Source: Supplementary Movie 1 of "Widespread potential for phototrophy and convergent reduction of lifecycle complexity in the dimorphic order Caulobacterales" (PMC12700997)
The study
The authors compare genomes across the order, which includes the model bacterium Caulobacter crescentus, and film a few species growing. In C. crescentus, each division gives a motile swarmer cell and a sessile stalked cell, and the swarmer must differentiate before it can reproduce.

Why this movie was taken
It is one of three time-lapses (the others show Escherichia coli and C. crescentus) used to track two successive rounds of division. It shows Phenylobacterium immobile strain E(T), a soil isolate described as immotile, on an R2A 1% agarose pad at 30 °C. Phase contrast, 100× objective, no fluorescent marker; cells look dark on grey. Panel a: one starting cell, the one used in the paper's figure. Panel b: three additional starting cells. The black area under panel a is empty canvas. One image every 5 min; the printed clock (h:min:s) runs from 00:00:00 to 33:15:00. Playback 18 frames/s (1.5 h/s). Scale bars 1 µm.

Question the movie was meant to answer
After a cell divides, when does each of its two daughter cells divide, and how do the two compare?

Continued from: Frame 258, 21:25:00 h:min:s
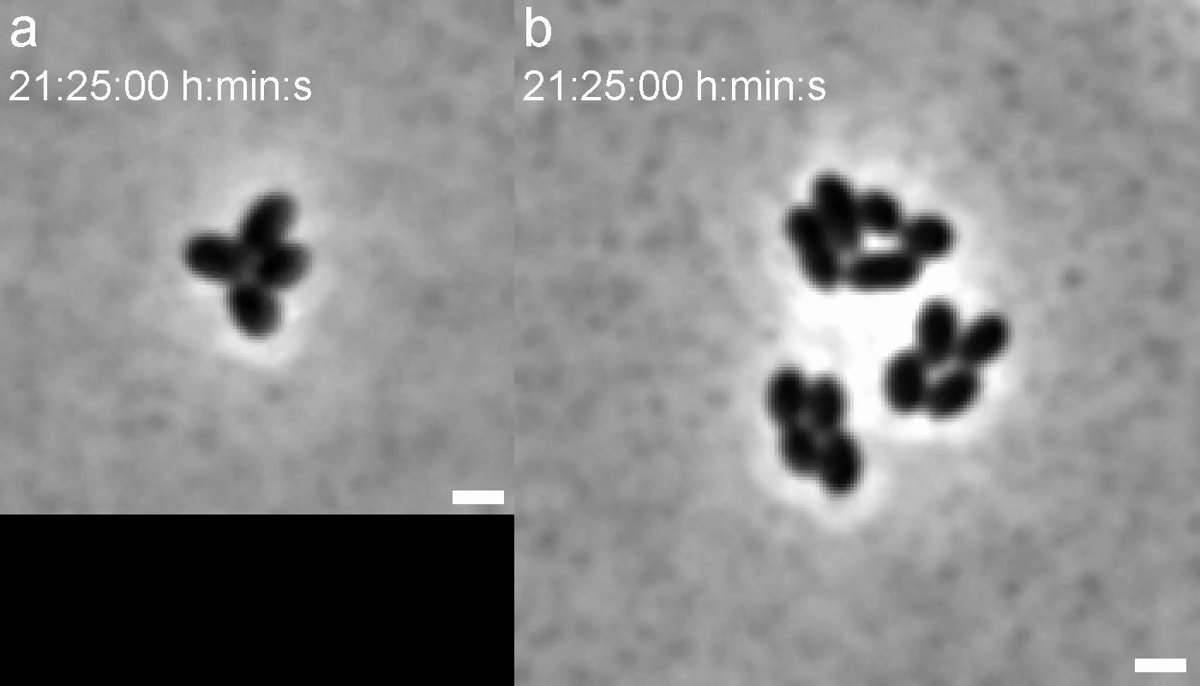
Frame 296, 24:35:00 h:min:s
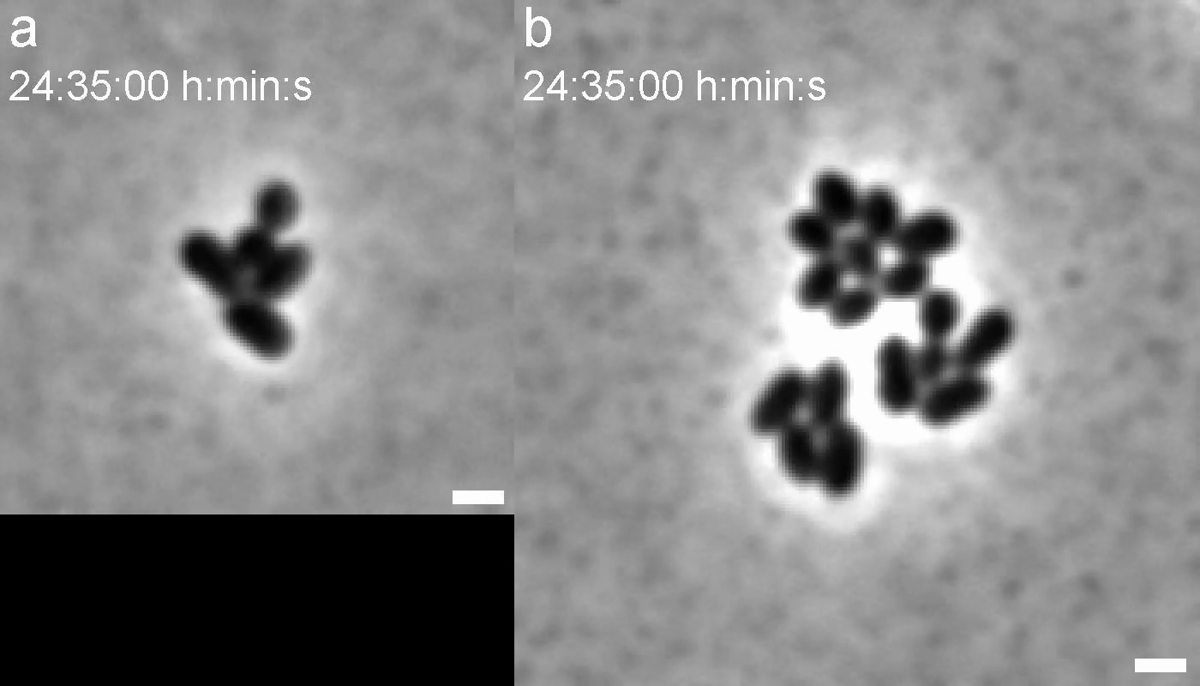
The third round now spreads from the upper family into two others, and the cells of each family enter it one at a time. In the upper family, the left-hand cell pinched into two lobes by about 22:30, confirming its suspected constriction. The upper-left and lower cells followed between about 23:35 and 24:00, making eight cells. The upper-left cell is the early divider's sister, so that pair is more than two and a half hours apart, with cycles of about 7 and 10 h. The left-hand and lower cells, the progeny of the later second-round sister, differ by about an hour and a half.

In the panel a and right-hand families, only the uppermost cell of each has pinched, both at about 24:20–24:25. Their relatives and the lower-left four keep elongating, so septation lags without any visible arrest of growth.

These third-round sister gaps are larger than those of the second round and can be a sizeable part of a cycle. That could reflect unequal replication starts, unequal birth size or accumulated variability. The unfinished pairs must divide before sister gaps there can be measured.

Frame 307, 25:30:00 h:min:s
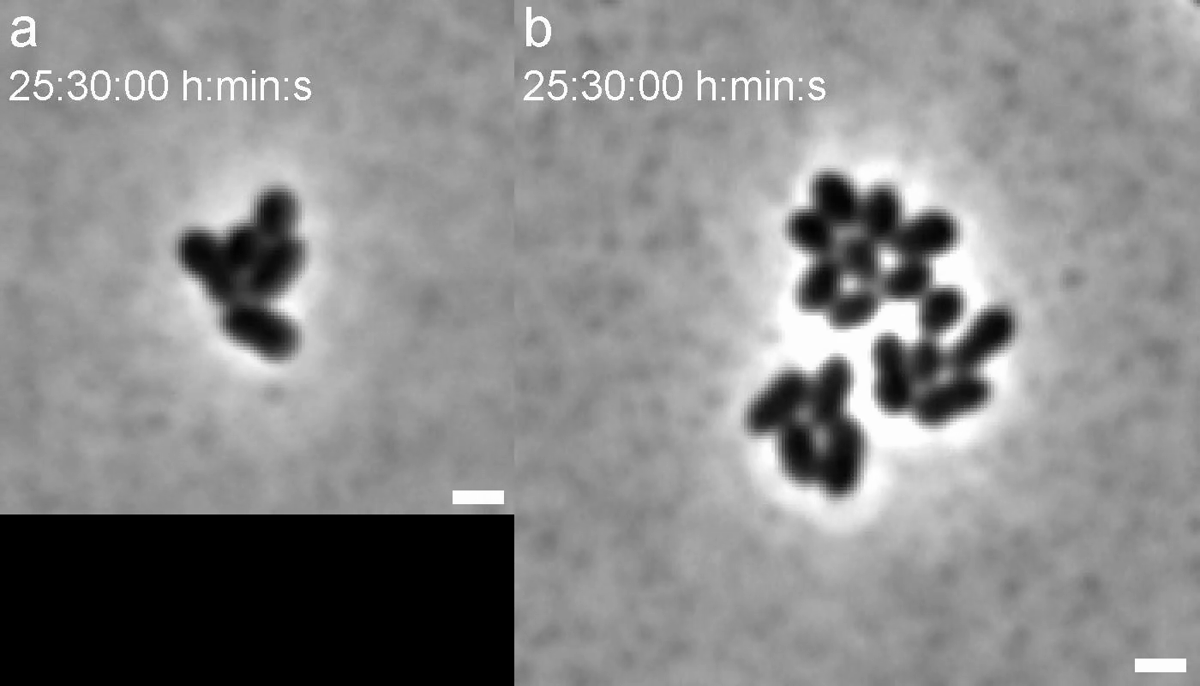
The cells behind in the third round are now starting to constrict, while the newest sisters hinge apart. In the right-hand family, the left cell, straight-sided at 24:35, gains a shallow waist by about 25:00 that deepens slightly. It is the sister of the family's first divider, since both came from the left-hand second-round sister, so this pair is already out of step by more than an hour. The upper-right and lower cells are also less even-flanked, though less convincingly.

The uppermost sisters in the panel a and right-hand families have tilted out of line, each with its neighbour, probably because growth against the neighbours bends a weakened envelope link. The lower panel a cell has lengthened by roughly 0.1 µm without a clear waist, so its later division does not reflect halted growth. The lower-left cells are at most beginning to narrow. The upper family's eight cells barely change, as expected soon after division.

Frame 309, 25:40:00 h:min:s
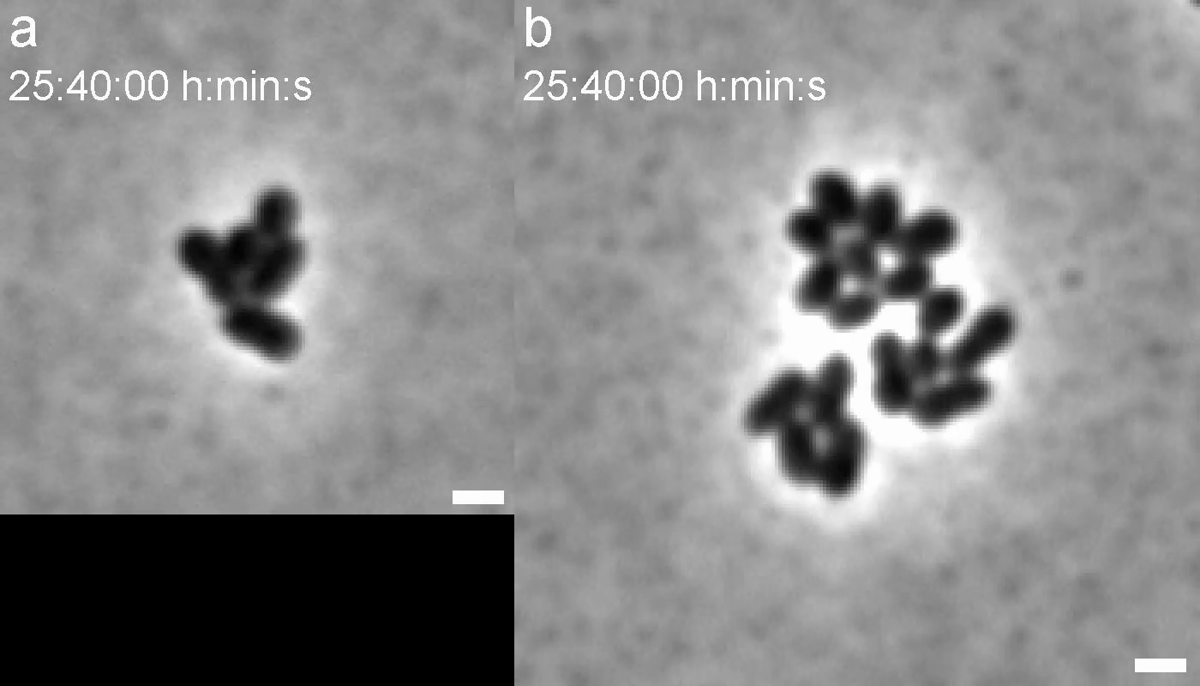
None of the *P. immobile* cells measurably advanced in these ten minutes: no new division finishes, and the newest sisters swing no further apart. Slow septation would look like this. The first founder took about two hours to pinch from a clear waist to a thin link, so a cell roughly 0.7 µm wide would narrow by only some 50 nm here, too little to resolve. The shallow waist of the left cell in the right-hand family is still present but not clearly deeper, so the interval cannot tell steady septal wall synthesis from a pause.

The lower panel a cell may have a slightly less even upper flank, and the lower-left family's cells still look at most slightly narrowed. Both hints are within flicker, so I would not call either a division start. The undivided cells therefore remain behind their pinched relatives, and the third-round sister gaps there stay unmeasured.

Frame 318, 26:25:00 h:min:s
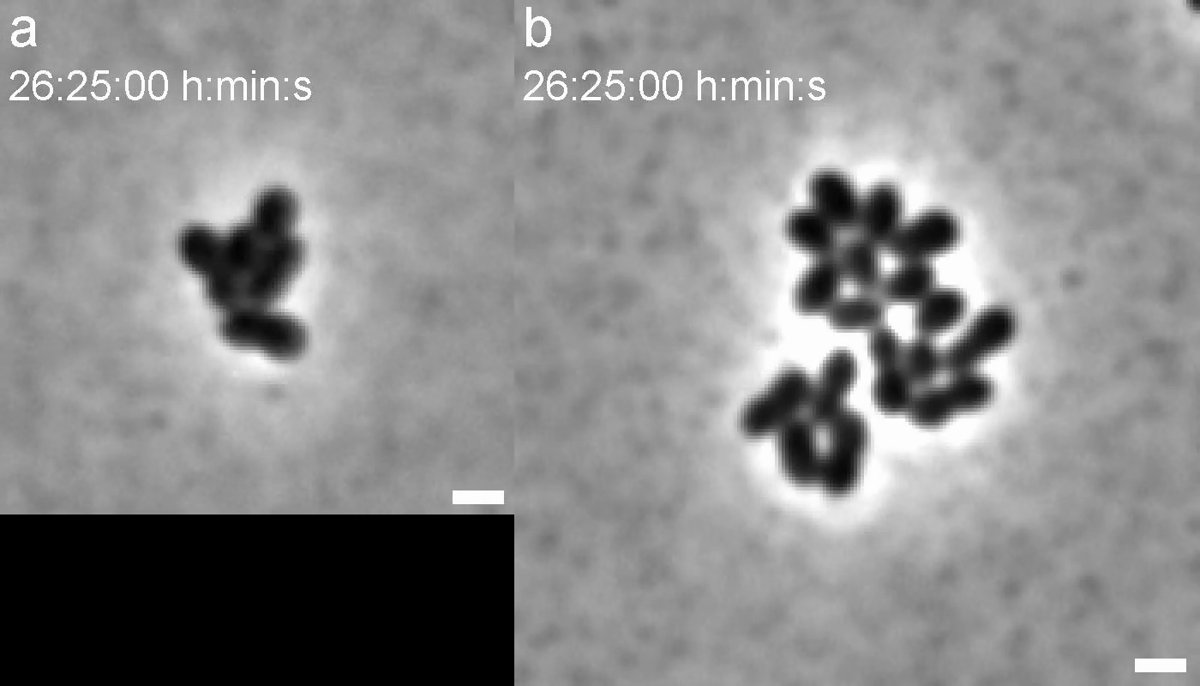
The third round is spreading from the early dividers to their slower relatives, with septation now visible in several cells that had only been elongating. In the right-hand family, the left cell's shallow waist has deepened into two lobes, still probably linked. The lower cell gains a waist from about 26:00 that is clear by 26:20. The upper-right cell is less clearly pinched. The left cell trails its own sister, the family's first divider, by about two hours, so it is delayed rather than blocked.

In the lower-left family, the upper-right cell now has a distinct waist and the upper-left a shallower one, while the lower two remain at most slightly narrowed. In panel a, the left cell, sister of that family's first divider, is beginning to narrow, and the lower cell's uneven upper flank, within flicker before, has persisted as a notch and is probably early constriction.

Gradual inward wall synthesis would explain this pace. Replication starts or birth size could set the order, but firm sister gaps here need completed divisions.

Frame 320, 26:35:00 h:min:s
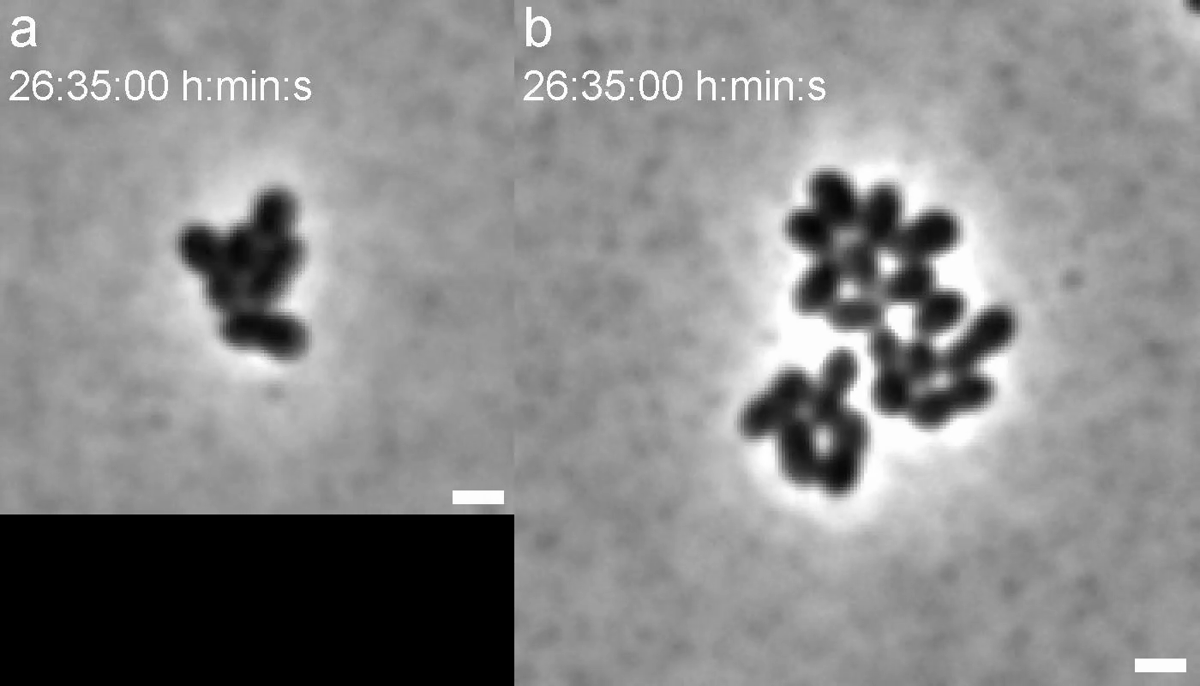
None of the *P. immobile* cells reaches a new stage in these ten minutes: no constricting cell separates, no new waist appears and no sisters swing apart. That fits septation lasting about two hours, in which inward growth of the wall should narrow a waist by only some 50 nm here, too little to resolve.

The waists reported last time do persist, in the left and lower cells of the right-hand family and the upper-right cell of the lower-left family, so they are probably real division sites. The lower panel a cell also keeps its notch on the upper flank without measurable deepening, which supports early constriction but does not prove it. The gaps between panel a cells look clearer at 26:30 and blur again by 26:35, a focus change rather than separation.

The slower relatives therefore remain part-way through division, and their lag behind the early dividers is still open.

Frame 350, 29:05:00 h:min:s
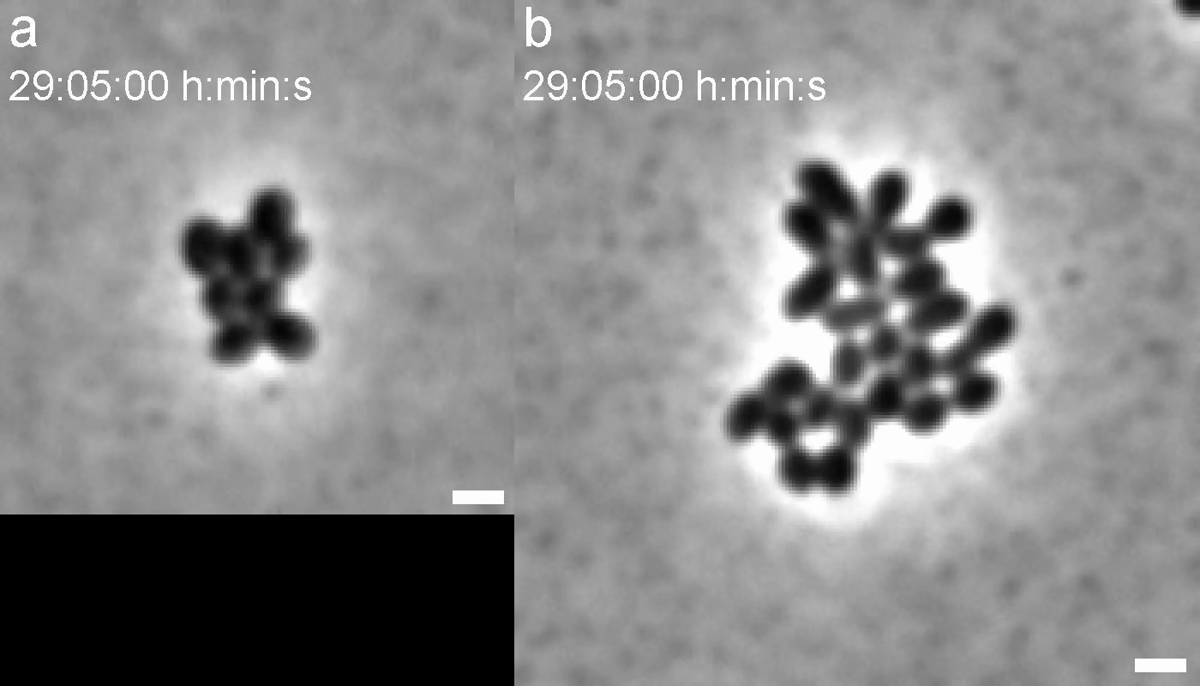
The third round is closing across all three panel b families and panel a, and a fourth has begun in the upper family. That family's right-hand cell, undivided at 26:35, narrows from about 27:25, is two lobes by 28:15 and is nearly split now. It is the outer progeny of the cell that pinched near 21:00, so its cycle again took about 7 h and this lineage remains fast.

In panel a, the left cell becomes two lobes by about 26:55, some two and a half hours after its sister at the top. The right-hand and lower cells, also sisters, follow together at about 28:10, and the lower pair then hinges into a V. One panel a pair is therefore far apart and the other nearly synchronous, although both mothers divided within half an hour of each other.

In the lower-left family, the upper-right cell separates first, at about 27:00, and its sister at lower right follows within half an hour; the lower-left cell pinches about an hour after its own sister at upper left. The right-hand family's left and lower cells complete two lobes by about 27:00, whereas its upper-right cell stays an uneven dumbbell whose division cannot be confirmed.

Inherited differences in size or replication timing could sustain the spread, but crowding may contribute.

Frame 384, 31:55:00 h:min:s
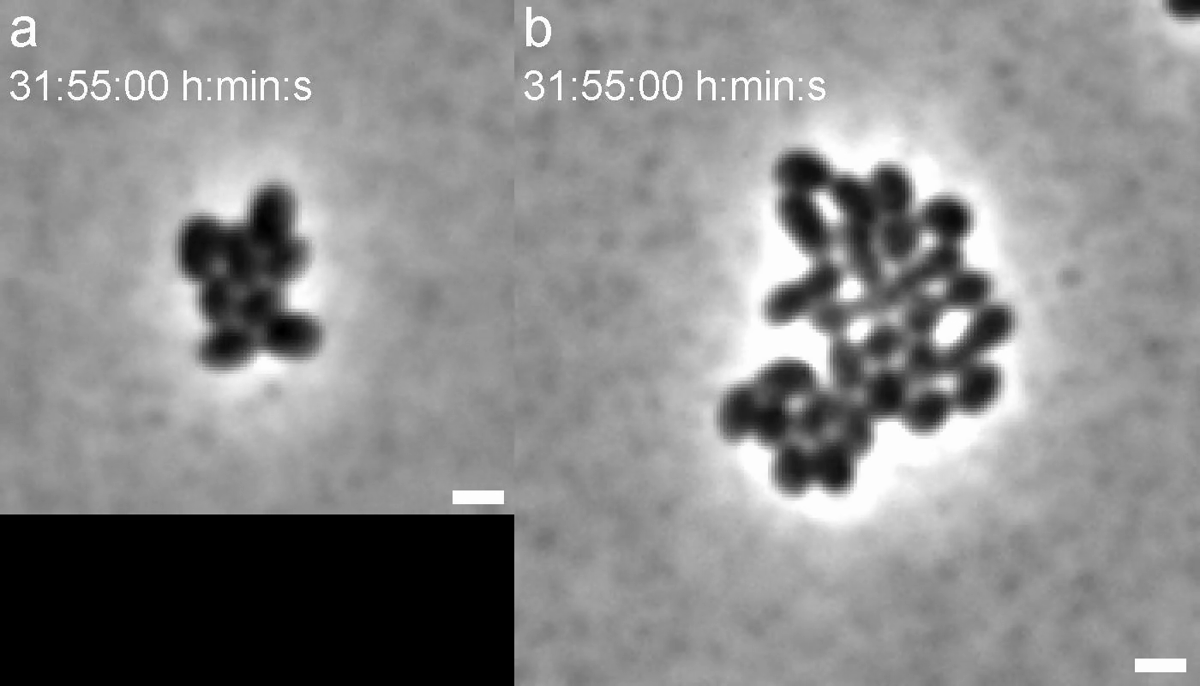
The fourth round now involves two families, with cells again dividing one after another. The upper family's top-left cell lengthens and narrows by about 30:30, then becomes two lobes by 31:25 that have hinged apart at 31:55. On the right side, the lower of two neighbouring rods pinches by about 31:00 and folds. This rod belongs to the right-hand family: it is the outer progeny of that family's first third-round divider and had come to lie against the upper family. Its cycle was only about six and a half hours, and its mother's was also short, about seven and a half. The rod above it, from the upper family, reaches two linked lobes nearly an hour later, and the upper family's left-hand cell gains a clear waist only near the end, more than nine hours after its birth.

Crowding has therefore not visibly slowed the fastest cells, and cycle lengths differ widely among neighbours on the same pad. The panel a cells lengthen, and their lowest pair spreads wider, but none shows a convincing new waist. Most lower-left cells also remain between divisions, as expected after their later third round. The spread probably reflects differences in size or replication timing, some perhaps passed from mother to daughter. Interior outlines are blurred by overlapping halos, so sister pairings there are uncertain.

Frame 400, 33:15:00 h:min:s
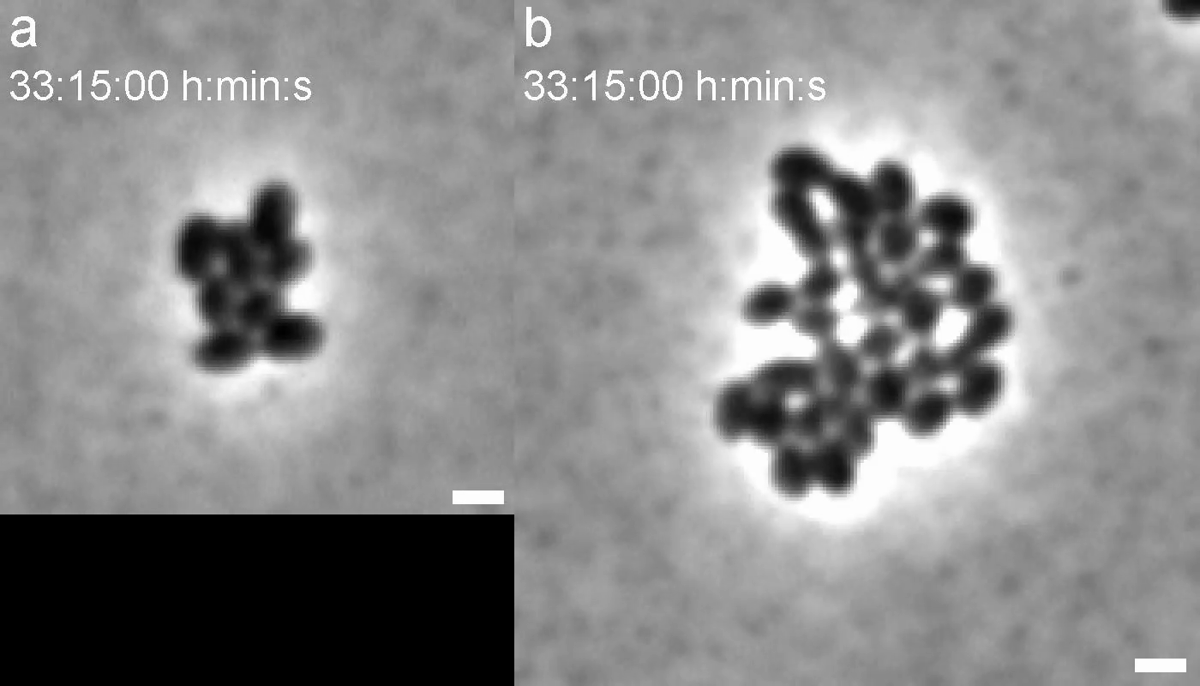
The upper family is finishing more fourth-round divisions as the movie ends. The diagonal rod on its right still held together as linked lobes at 32:20. By 32:25 the lobes had sprung out of line, one tucked under the cell above and the other toward the colony interior. After gradual pinching, so quick a shift suggests that the last envelope link gave way, releasing stress from growth, much as three of the four founders folded within single five-minute intervals. The left-hand cell's waist thins to a narrow link by about 32:35, and its lobes then hinge apart more gradually.

Elsewhere, panel a and most lower-left cells show no clear new division. The arched cell atop the lower-left family straightens and seems longer, but its end blurs into a neighbour.

Two rounds of sister comparison are now in hand. In the second round the gaps were ten minutes to about an hour in three families and nearly an hour and a half in the upper one, within 8–10 h cycles. In the third, three of seven measurable pairs were two hours or more apart. Nearly every cell kept growing and divided, so there is no arrest, but the larger gaps leave room for a replication asymmetry as well as for ordinary variability.

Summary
Each *P. immobile* rod elongates at nearly constant width, pinches near mid-cell over roughly two to three hours, and yields two daughters that both keep growing. The founders grew little in the first 90 minutes, probably leaving a lag, then lengthened by about 35% by 5:50, when the longest was already two linked lobes. All four had divided, or nearly so, by 10:00. In the second round the daughters became two lobes between about 13:45 and 18:50, with cycles of roughly 8–10 h counted from one two-lobed stage to the next. The third began near 19:20 in the upper family and was closing across the colonies by 29:05, with cycles from about 7 to over 11 h. A fourth had by then begun in the upper family, and the right-hand family joined it by 31:00. By 33:15 panel a holds eight cells, and the three panel b families have merged. Daughters usually hinged out of line after pinching and stayed close to relatives, probably because growth strains a weakening envelope link while agarose resists sliding. Wall synthesis, FtsZ and DNA replication are inferred from other bacteria; phase contrast shows only mass and shape.

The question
Largely answered in timing, not in cause. In the second round, both sisters in all four families divided about 8–10 h after birth. They reached two lobes about ten minutes apart in the right-hand family (both by 16:55), half an hour apart in panel a (16:15 and about 16:40), under an hour apart in the lower-left family (18:00 and 18:50), and nearly an hour and a half apart in the upper family (13:45 and 15:10). So second-round sisters are roughly, not strictly, synchronous. In the third round, where sisters can still be followed, seven pairs differ by almost nothing to more than two and a half hours. Three exceed two hours, with cycles of about 7–8 h against 10–11 h. That contrast is proportionally similar to the clearest *C. crescentus* pair in the authors' comparison movie (about 70 and 95 min), whereas the *E. coli* pair split almost together. A fixed long delay in one daughter is therefore not supported, because many pairs lack it, but a variable or occasional asymmetry is not excluded. The founders' pole ages are unknown; as far as third-round ends can be followed, neither the older- nor the newer-pole cell consistently divides first.

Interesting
First, short cycles ran in particular lines. The upper family's right-hand cell took about 7 h and so did one of its progeny; the right-hand family's first third-round divider took about 7.5 h and one of its progeny about 6.5 h, while relatives needed 10 h or more. Cycle speed might be inherited through size or replication state, or this may be chance; I have low to moderate confidence. Tracking many lineages in microfluidic chambers would test mother–daughter and sister correlations.

Second, length did not set division order. In the lower-left family the shorter sister pinched first, in panel a and the upper family the longer. Septation may follow chromosome timing or added length more than absolute size. The observation is fairly secure, but rests on few pairs. A labelled replisome and FtsZ, with pole ages tracked, would show which event differs.

Third, daughters often folded abruptly. Three of four founders went from a straight dumbbell to a bent pair within one five-minute interval (by 6:55, 7:05 and 8:10), and a fourth-round cell did so between 32:20 and 32:25. A stiff envelope link may break unevenly under growth stress; adhesion is an alternative. *E. coli* and *C. crescentus* sisters also hinge or slide past each other on the pads of the comparison movies, so bending itself is not special to this species. I am confident of the folding, less so of its cause. Faster imaging with membrane dye, photobleaching of a cytoplasmic marker, and septal-hydrolase mutants would separate these.

